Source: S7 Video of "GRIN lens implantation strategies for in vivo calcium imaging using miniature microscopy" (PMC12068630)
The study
A surgical protocol paper. The authors describe how to implant gradient-index (GRIN) relay lenses in the mouse brain so that a small head-mounted one-photon microscope (UCLA Miniscope) can record calcium activity in different brain regions during free behaviour.

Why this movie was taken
It is the example raw recording for hippocampal region CA2, one of a set with one movie per region or pair of regions. It was filmed with a Miniscope V3 through a relay lens 1 mm in diameter and 4 mm long; mice were six to eight weeks old at surgery. The single greyscale channel is fluorescence from a genetically encoded calcium indicator (GCaMP type; exact construct and mouse line not given in the main text), brighter when calcium rises. One panel, raw video, with no labels. Frame rate, scale and the animal's behaviour during the clip are not stated. The file has 1000 frames, about half of them distinct, so repeated frames are expected.

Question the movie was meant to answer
What does raw calcium imaging in CA2 look like through this lens, and can activity of individual cells be followed over time?

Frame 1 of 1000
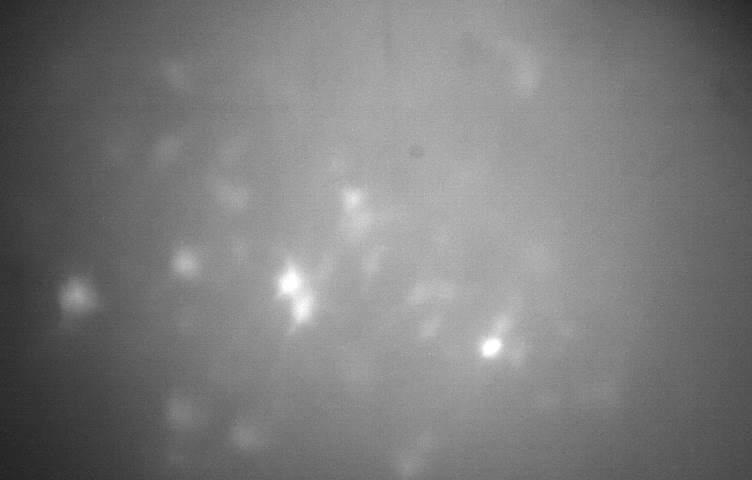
Neurons of hippocampal area CA2 lie beneath the implanted lens, in a short stretch of circuit between CA3 and CA1. In other work, CA2 pyramidal cells receive entorhinal, CA3 and dentate input, drive CA1, and contribute to social memory. When such a cell fires, voltage-gated channels let calcium into the soma and dendrites; GCaMP binds it and brightens within tens to hundreds of milliseconds, then fades over roughly a second as pumps and exchangers clear the calcium. Each flash therefore reports a spike or burst, smoothed in time. The recording tests whether such events can be assigned to individual cells.

At the start, a sparse set of cells stands out: two touching bright somata near the centre, a compact, very bright one with a fainter streak beside it, possibly a dendrite or neighbouring cell, and about a dozen dimmer, blurred bodies that probably sit deeper or hold less calcium. The diffuse glow between them is probably neuropil and out-of-focus neurons, which one-photon light also excites. A single frame cannot separate recent firing from strong indicator expression or chronically high calcium in an unhealthy cell; only cells that brighten and decay will prove to be active.

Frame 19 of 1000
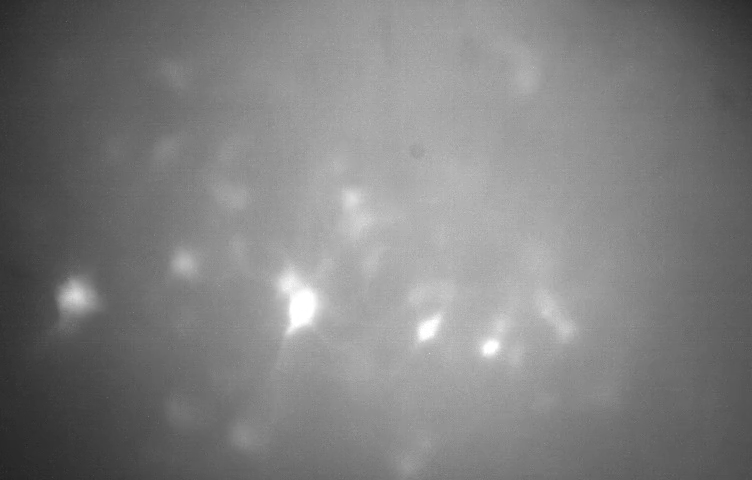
Several CA2 neurons are now firing on their own schedules. In the touching pair, the upper soma fades while its lower neighbour brightens steadily until it saturates the camera. Opposite changes in adjacent cells rule out a shared cause such as focus or illumination: calcium is being cleared from one as it builds in the other. The lower cell's long climb suggests a burst or train of spikes whose calcium adds up faster than pumps remove it. A thin process below it also becomes visible, probably a dendrite where back-propagating spikes open calcium channels. The outermost neuron, well away on the other side of the pair, climbs throughout as well.

A spindle-shaped neuron, barely visible at first, starts to rise before the midpoint. An elongated body farther along brightens at nearly the same time, its outer lobe slightly later than its inner one, so it may be two adjoining cells. This recruitment could reflect shared input or coincidence; one episode cannot tell. The compact bright cell dims modestly, so its glow was at least partly activity-related, and two dimmer bodies fade with it. The other dim bodies barely change, so activity remains sparse.

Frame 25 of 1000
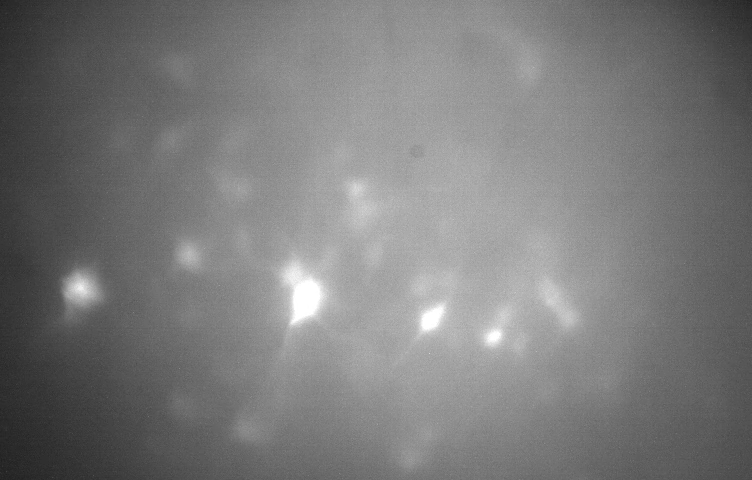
Calcium is still building in three CA2 neurons. The spindle-shaped neuron grows brighter, and a thin process running away from it becomes clearer, probably a dendrite into which spikes back-propagate, as suggested for the large cell of the touching pair. That large cell's saturated core grows by about a quarter and its proximal process stays bright, so entry still seems to exceed clearance, although saturation hides the true rate. The outermost neuron on the other side of the pair also gains calcium, more slowly than before. The compact cell fades slightly, while most dim neurons show no clear response. Activity therefore remains confined to a few cells.

The whole population also shifts together by about a third of a soma, fastest at first, while a dark speck on the optics stays put. The brain is therefore moving relative to the lens, probably with head movement, breathing or pulse. The diffuse glow falls by about 4% during the shift, so some dimming may come from movement or focus. Because the cells keep their arrangement, each can still be followed, but their traces need motion correction before small brightness changes are read as calcium.

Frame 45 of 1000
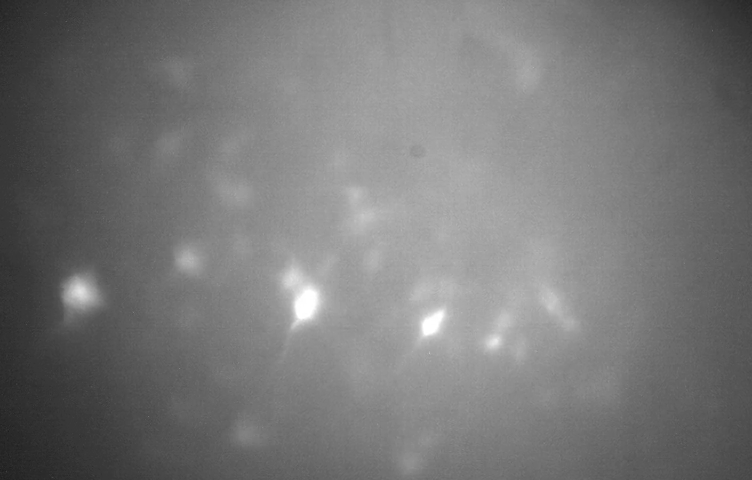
Calcium clearance is now overtaking entry in the large cell of the touching pair. Its saturated area shrinks gradually to about half and its halo contracts, probably because its burst has ended or slowed and pumps and exchangers are removing calcium faster than new spikes admit it. The soma still clips the camera, so the true fall is probably larger than it looks. The retreating glare leaves the base of its process more distinct, which need not mean more calcium there.

The spindle-shaped neuron stays near its peak while its fine process fades slightly toward the end. Thin dendrites often clear calcium faster than somata because they have more membrane per volume, though a small focus change could also hide the process. The compact cell keeps dimming and the elongated body weakens, its outer lobe most. The spindle cell and the outermost neuron hold up meanwhile, so a general loss of light or focus is unlikely to explain these declines. No new cell clearly joins in. The tissue swings back by roughly half of its previous shift, so the earlier movement was largely an excursion of the brain under the lens rather than steady drift.

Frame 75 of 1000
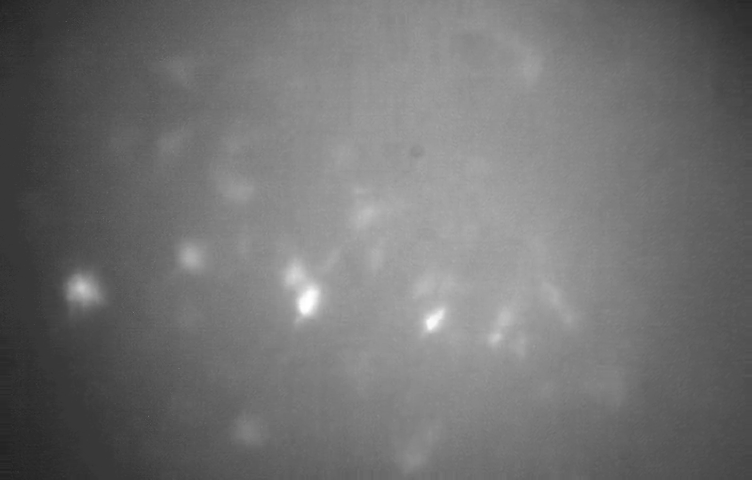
The active CA2 neurons are now winding down together, with clearance overtaking calcium entry in the spindle-shaped cell as well as in the large cell of the touching pair. Both somata shrink steadily within their saturated cores. Their thin lower processes fade almost completely while the somata stay bright, supporting the earlier idea that fine dendrites clear calcium sooner, although weak signal there also sinks into the background first. The decline is gradual, so each cell may still be firing at a falling rate; without a frame rate, indicator kinetics alone cannot be excluded.

The compact cell loses most of its excess brightness and now nearly matches the streak beside it, so much of its initial glow reflected activity rather than only strong expression. The upper soma of the pair holds steady, as does a faint process extending up beside it, and most dim bodies barely change. This makes a general loss of light an unlikely cause, though a small focus change could contribute as the tissue drifts slightly.

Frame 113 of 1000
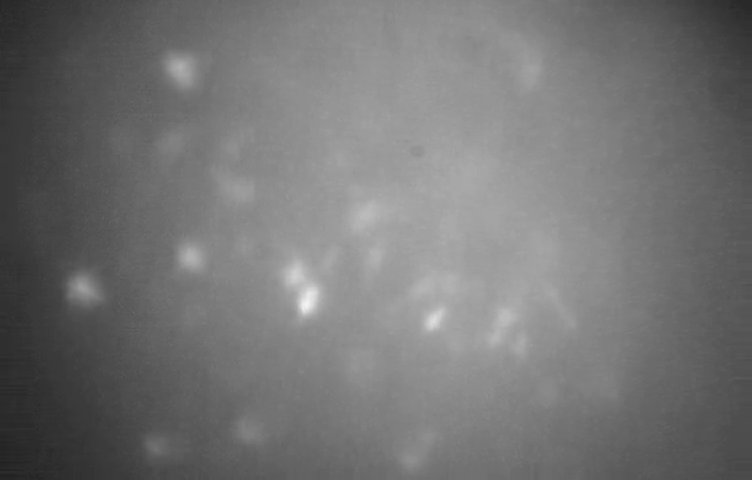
Activity in CA2 is passing to different neurons as the earlier responders keep clearing calcium. A cell near the lower edge, indistinguishable from background before, brightens first and then holds a modest level. Later, a neuron on the far side of the field, until now one of the dim, blurred bodies, rises steeply and is still bright at the end. Its abrupt climb suggests a burst of spikes, and it shows that at least one dim body was a quiet, responsive cell. It remains blurred while bright, so it probably lies outside the focal plane.

Meanwhile the large cell of the touching pair and the spindle-shaped neuron lose most of their saturated cores, and the compact cell sinks to the level of its streak. The process beside the pair's upper soma also fades, perhaps partly through a focus change. Nearby dim bodies stay nearly constant, so a focus shift poorly explains the new rises. The staggered onsets favour separate firing episodes, though their inputs are unknown.

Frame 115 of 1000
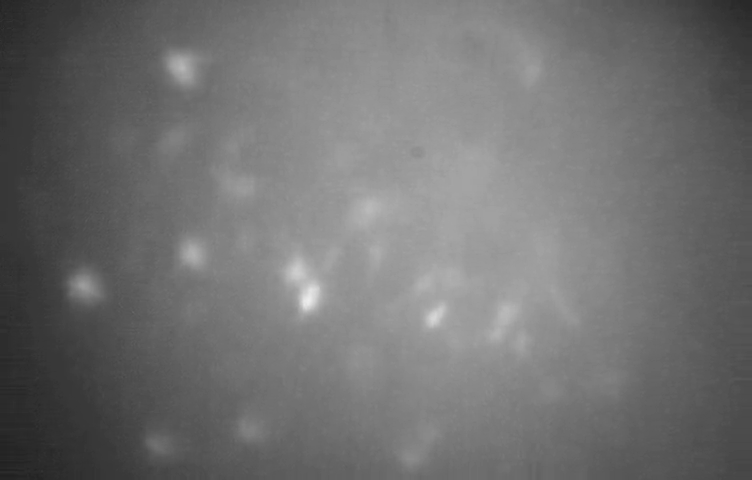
The brain steps slightly relative to the lens while calcium in most of the active CA2 neurons barely changes. The somata shift together by about a tenth of a cell width and keep their arrangement, while the dark speck on the optics stays put. Such a quick, shared step is probably a small jolt from head movement, breathing or pulse, although the animal's behaviour is not shown.

The late-responding neuron on the far side still brightens slightly, continuing its earlier climb, so calcium entry there probably still outpaces clearance. The large cell of the touching pair and the spindle-shaped neuron keep bright cores, but the interval is too short to show whether they are still firing, because calcium and GCaMP outlast the spikes. The diffuse glow drops by about 2% with the step, and the fine process beside the pair's upper soma looks marginally clearer; a slight focus change could do both. No new cell joins in. The step would still create false rises and dips at cell edges if regions were held fixed, so the traces need motion correction.

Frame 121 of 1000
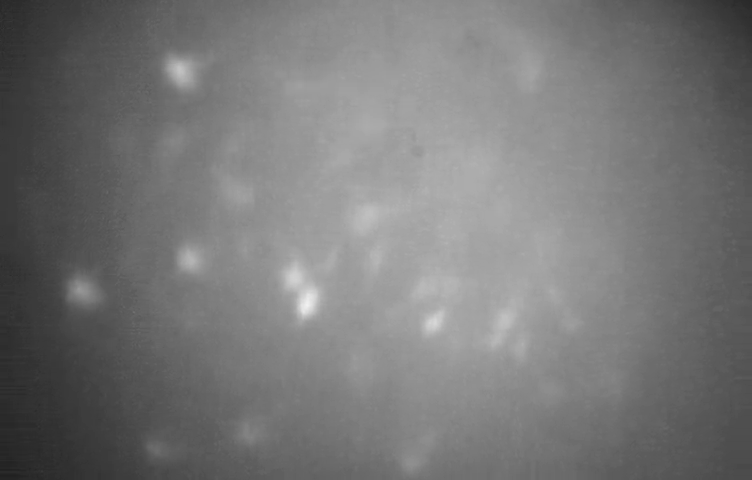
The CA2 tissue springs back beneath the lens, reversing its previous step, while calcium in most resolved neurons stays nearly level. The somata barely move at first, then shift together by roughly a fifth of a cell width late in the interval, keeping their arrangement while the dark speck on the optics stays put. This out-and-back movement suggests brief jolts rather than steady drift. The far-side neuron gains calcium even before the tissue moves and is near its peak by the end, so its rise is not made by the motion. The lower-edge cell begins to fade.

The diffuse glow brightens by about 5% over the whole field as the tissue returns, having dipped when it stepped away. It could report calcium in neuropil or deeper, unresolved neurons, perhaps from a shared volley of input, but this tie to position makes movement or a slight focus change more likely. Several faint structures lose contrast at the same moment, including the thin streak past the elongated body, which fits a focus change better than calcium clearance in all of them. The large cell of the pair and the spindle-shaped neuron remain bright, and no new soma clearly fires.

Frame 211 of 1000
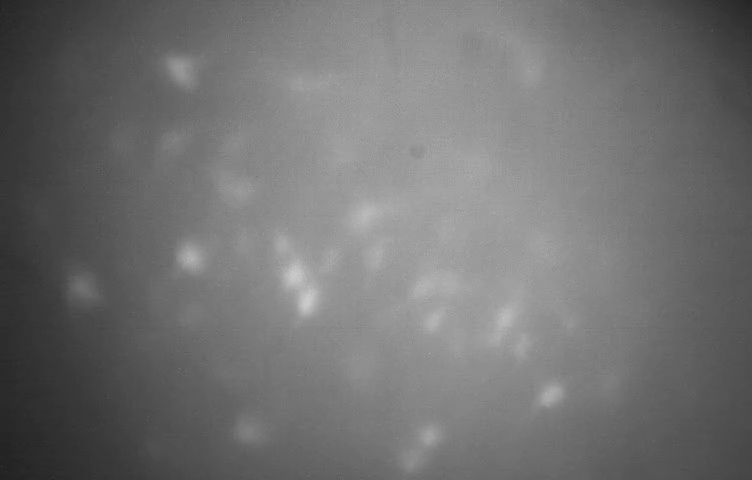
A loose group of CA2 neurons fires near mid-interval while the earlier responders keep clearing calcium. A cell beyond the compact cell, toward the lower edge, fires briefly first, fades, then fires again more strongly and peaks last. Between its two episodes, a second lower-edge neuron, a third soma beside the touching pair and a blurred body farther up the field start to rise within about ten frames, and a dim, broad body just above the spindle cell brightens briefly. This near-coincidence makes shared input or a population burst plausible, but does not prove it. Stable neighbouring bodies argue against a focus change, although the diffuse glow rises a few percent at the same time.

The third soma flares with a thin process, probably its dendrite. The process dims faster, and the soma has lost about three-quarters of its rise by the end. That brief transient shows how quickly this indicator can dim here. The large cell of the pair and the spindle-shaped neuron take about three times longer to halve, so indicator kinetics alone look unlikely; continued firing, or a heavier calcium load, is more probable. The far-side neuron fades and the first lower-edge cell returns to background.

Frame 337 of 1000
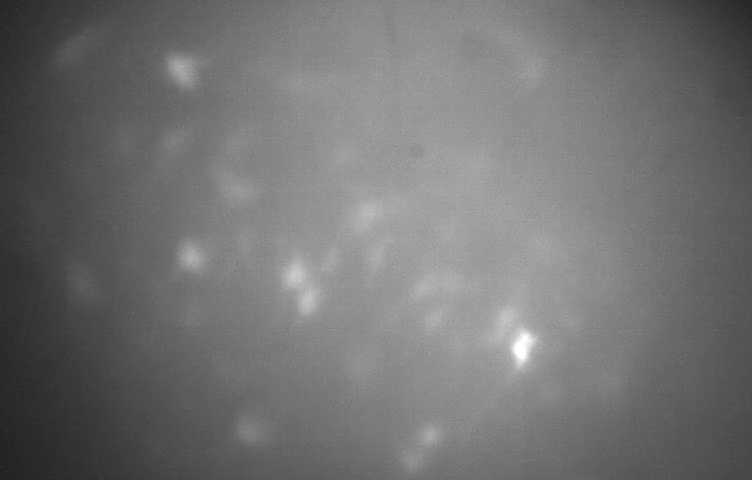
Calcium surges late in this interval in a small CA2 neuron tucked against an elongated neighbour. It stays dim through most of the interval, then brightens abruptly and keeps rising until its soma saturates the camera, as expected if a burst or spike train adds calcium faster than it can be removed. The neighbour shows no transient of its own beside this glare, so the two can still be separated. The far-side neuron, still fading from its first episode, fires again a few frames later; its rise is steeper and it is already declining by the end. The second lower-edge neuron also fires again, in two small steps. This near-coincidence could reflect shared input or chance.

Earlier, two blurred, elongated structures near the far-side neuron brighten in overlapping episodes and then weaken. They may be processes or out-of-focus somata stretched by lens aberrations near its edge.

Meanwhile the cell beyond the small neuron fades almost to background, and the third soma beside the touching pair disappears from view. The pair's large cell is now dimmer than its upper partner, so much of its long-lasting brightness was activity-related. Many nearby cells stay steady, arguing against a general focus change.

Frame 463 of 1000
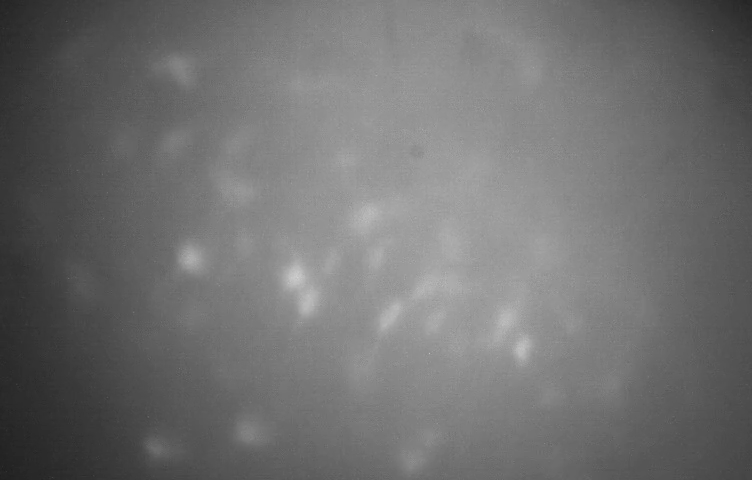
Calcium is cleared from the small neuron that had just saturated the camera, while other CA2 cells begin new transients. Its clipped core grows for a few frames more, then shrinks and is lost before the first third of the interval is over; the soma then fades more slowly. Its elongated neighbour does not follow and ends slightly clearer, helped by the reduced glare. The far-side neuron also declines.

A lower-edge cell not seen before flares briefly as this decay proceeds. Later, a slender neuron between the touching pair and the small neuron appears abruptly with a long process. At nearly the same time, the lower-edge cell that fired shortly before the far-side neuron's first episode lights up again, so one dim cell can be recognised across separate transients. The slender cell's process loses its calcium faster than its soma, again suggesting spikes back-propagating into a dendrite that clears calcium quickly. The transient resembles that of the third soma beside the pair but comes from a different cell.

The touching pair stays nearly steady, so these are cell-specific events rather than a focus change. Their shared timing could reflect common input or coincidence.

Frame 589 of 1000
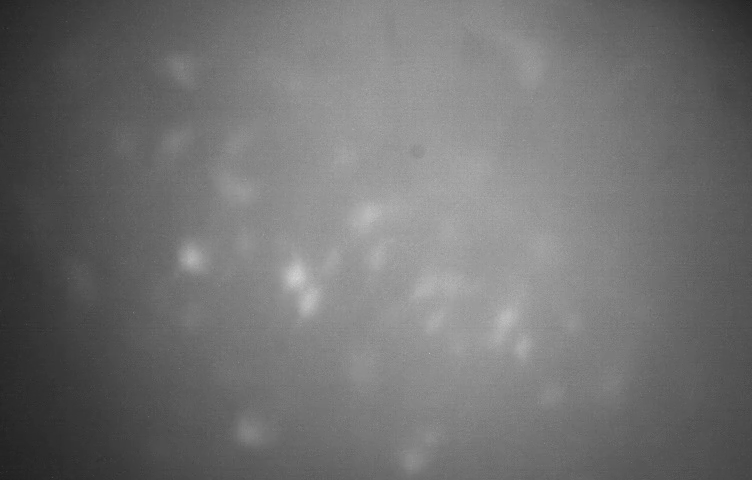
CA2 activity stays sparse. The slender neuron and the lower-edge soma that lit up at nearly the same time also fade together, the slender one somewhat faster, and both are almost gone in the first half of the interval. Their similar time courses fit two brief bursts, but one pairing cannot show shared input.

The cell beyond the small neuron, which fired twice when the third soma flared, then fires again. It brightens abruptly with a short tapering process, probably a proximal dendrite reached by back-propagating spikes. The process dims faster, and the soma falls steadily almost to its starting level, as expected if a single burst is followed by calcium clearance. Because the soma reappears at the same place with a similar process, one cell can be followed through repeated transients even though it is nearly invisible between them.

The small neuron keeps dimming and falls below its elongated neighbour. Its decay far outlasts the new transient, so a heavier calcium load or continued sparse firing is likely. The touching pair and many dim bodies hold nearly steady, so these are cell-specific changes; steady brightness alone cannot distinguish tonic firing from strong baseline fluorescence.

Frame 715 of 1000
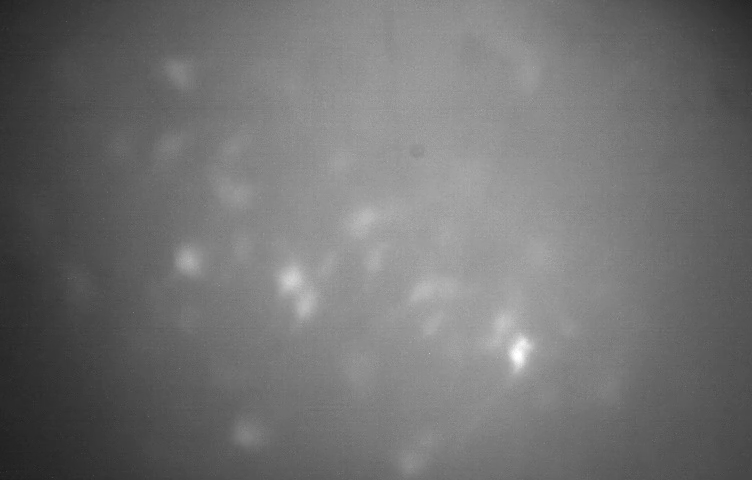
Three already identified CA2 neurons fire again, one after the other, so single cells can be followed across repeated episodes. The upper soma of the touching pair, steady since its early fade, flares abruptly near mid-interval with a thin process running past its partner, probably a dendrite invaded by back-propagating spikes. The process dims about twice as fast as the soma, which returns close to its earlier level after a small second rise, while the lower partner does not follow. Its standing glow therefore does not mark an unresponsive cell, though the source of that glow remains unresolved.

As this calcium clears, the far-side neuron fires for a third time, more weakly than before, and fades. The small neuron then begins to rise and saturates the camera by the end, with a faint process trailing away from it. Its elongated neighbour again does not follow. This second surge suggests another burst or spike train rather than lingering calcium from the first. The staggered onsets favour separate episodes, although sequential drive by a shared input remains possible.

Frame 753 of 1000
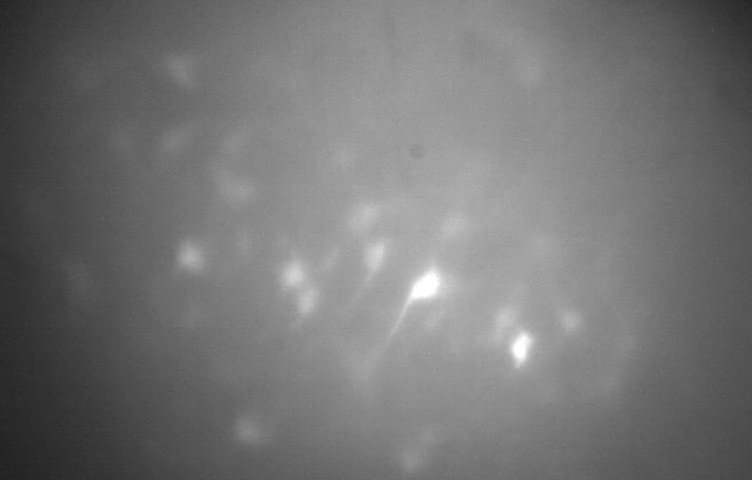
CA2 activity is now recruiting a cluster of neurons between the touching pair and the small neuron. The dim, broad body above the spindle cell gains calcium in steps: it rises early, dips slightly, climbs again, then jumps until its soma saturates the camera. This suggests successive bursts whose calcium adds up before pumps can clear it. Its tapering process lights up progressively farther from the soma, probably a dendrite invaded by back-propagating spikes, though the far end may simply be rising above background.

At the time of the final jump, a teardrop-shaped neuron closer to the pair, different from the slender cell that fired earlier, brightens with a thin process parallel to the first. A faint soma beyond the small neuron's elongated neighbour brightens within a few frames, at about the place of the outer lobe of the elongated body active at the start. Parallel processes fit the aligned dendrites of hippocampal pyramidal cells. This near-simultaneous rise makes shared input plausible, perhaps a population burst, but does not prove it. The touching pair's somata stay nearly steady, arguing against a focus change.

Meanwhile the small neuron peaks near mid-interval, then its saturated core shrinks to less than half as its faint process fades, so clearance is beginning to win there.

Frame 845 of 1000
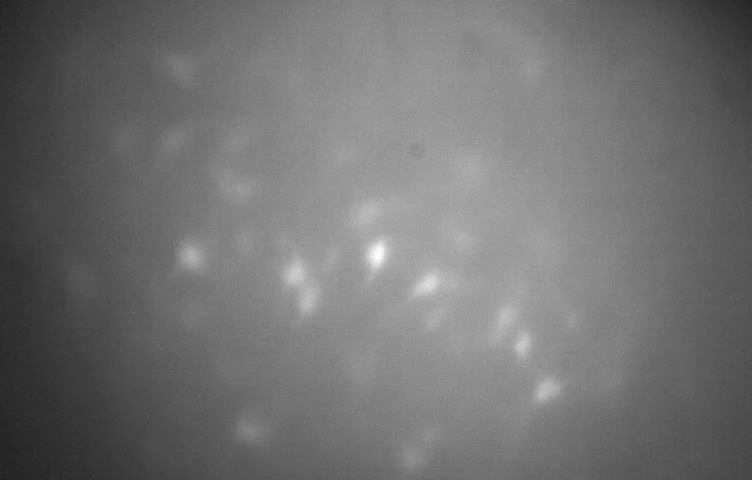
The apparent cluster burst breaks up as its CA2 neurons follow different calcium time courses. The teardrop-shaped neuron, only beginning to respond before, rapidly saturates the camera; its core and process shrink, grow again near mid-interval, then fade. This second growth suggests renewed or continuing firing. The broad neuron peaks early in the interval; its process and then its soma dim steadily as clearance wins. Any shared input therefore did not produce matching responses, though differences in calcium handling or indicator level could contribute.

A large, blurred body farther up the field rises with the teardrop neuron and soon weakens, adding another near-coincident response. As its glow wanes, a faint body closer to the broad neuron brightens slightly.

The small neuron loses its saturated core and approaches its elongated neighbour's brightness. Near the end, the soma beyond it that fired in earlier episodes lights up abruptly again, at the same position. The touching pair holds nearly steady, so these remain cell-specific changes.

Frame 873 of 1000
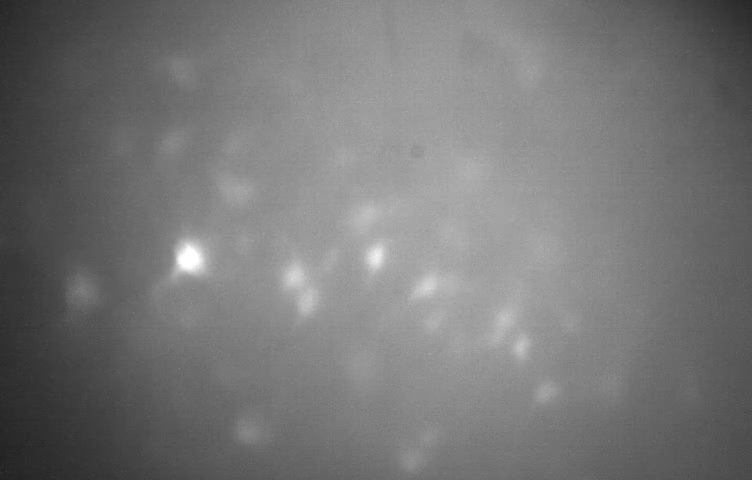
Activity in CA2 now moves to the opposite side of the touching pair, where a bright isolated neuron that has been steady until now fires strongly. Its calcium is nearly flat at first, then climbs almost without pause until the soma saturates the camera, suggesting a sustained spike train that outpaces clearance. A curved process emerges as the soma brightens and can be followed farther out, probably a dendrite carrying back-propagating spikes. It leaves on the same side as the processes of the teardrop and broad neurons, which supports aligned pyramidal dendrites.

The outermost neuron, bright at the start of the recording and quiet since its long decay, begins to respond a few frames later, briefly dips, then starts to rise again. Because it dips while its neighbour keeps climbing, scattered glare from that neighbour is an unlikely cause. It shows that this cell too can be followed across two episodes. Shared input remains possible, with unequal responses.

Meanwhile the soma beyond the small neuron loses much of its brief transient, and the teardrop neuron dims more gradually as clearance wins. The touching pair hardly changes, arguing against a focus shift.

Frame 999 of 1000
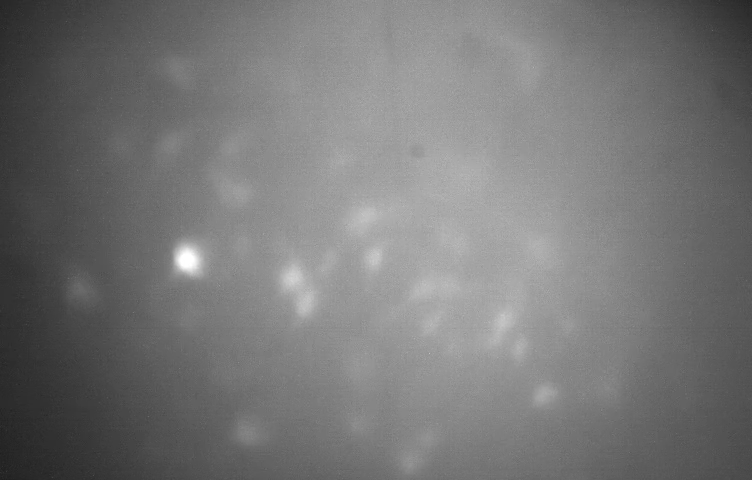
The bright isolated neuron reaches its calcium peak, and then clearance overtakes entry. Its saturated core first enlarges, then shrinks steadily; its process, brightest near the peak, fades well before the soma, as expected of a thin dendrite. The outermost neuron had only paused: it climbs steeply early in the interval with a short process on the same side, then fades to slightly below its starting level. Another near-coincident rise fits shared input, though unequal durations again mean unequal responses.

The teardrop neuron beyond the touching pair, which had been dimming, surges again slightly later and then decays, with a small simultaneous rise in the broad neuron. Near the end, the soma beyond the small neuron fires again as a lower-edge cell flares and begins fading. The touching pair holds nearly steady, so these are cell-specific events.

The movie ends with sparse, shifting activity in which individual CA2 cells can be followed through repeated transients, although saturation, blur and tissue movement limit measurement of their size.

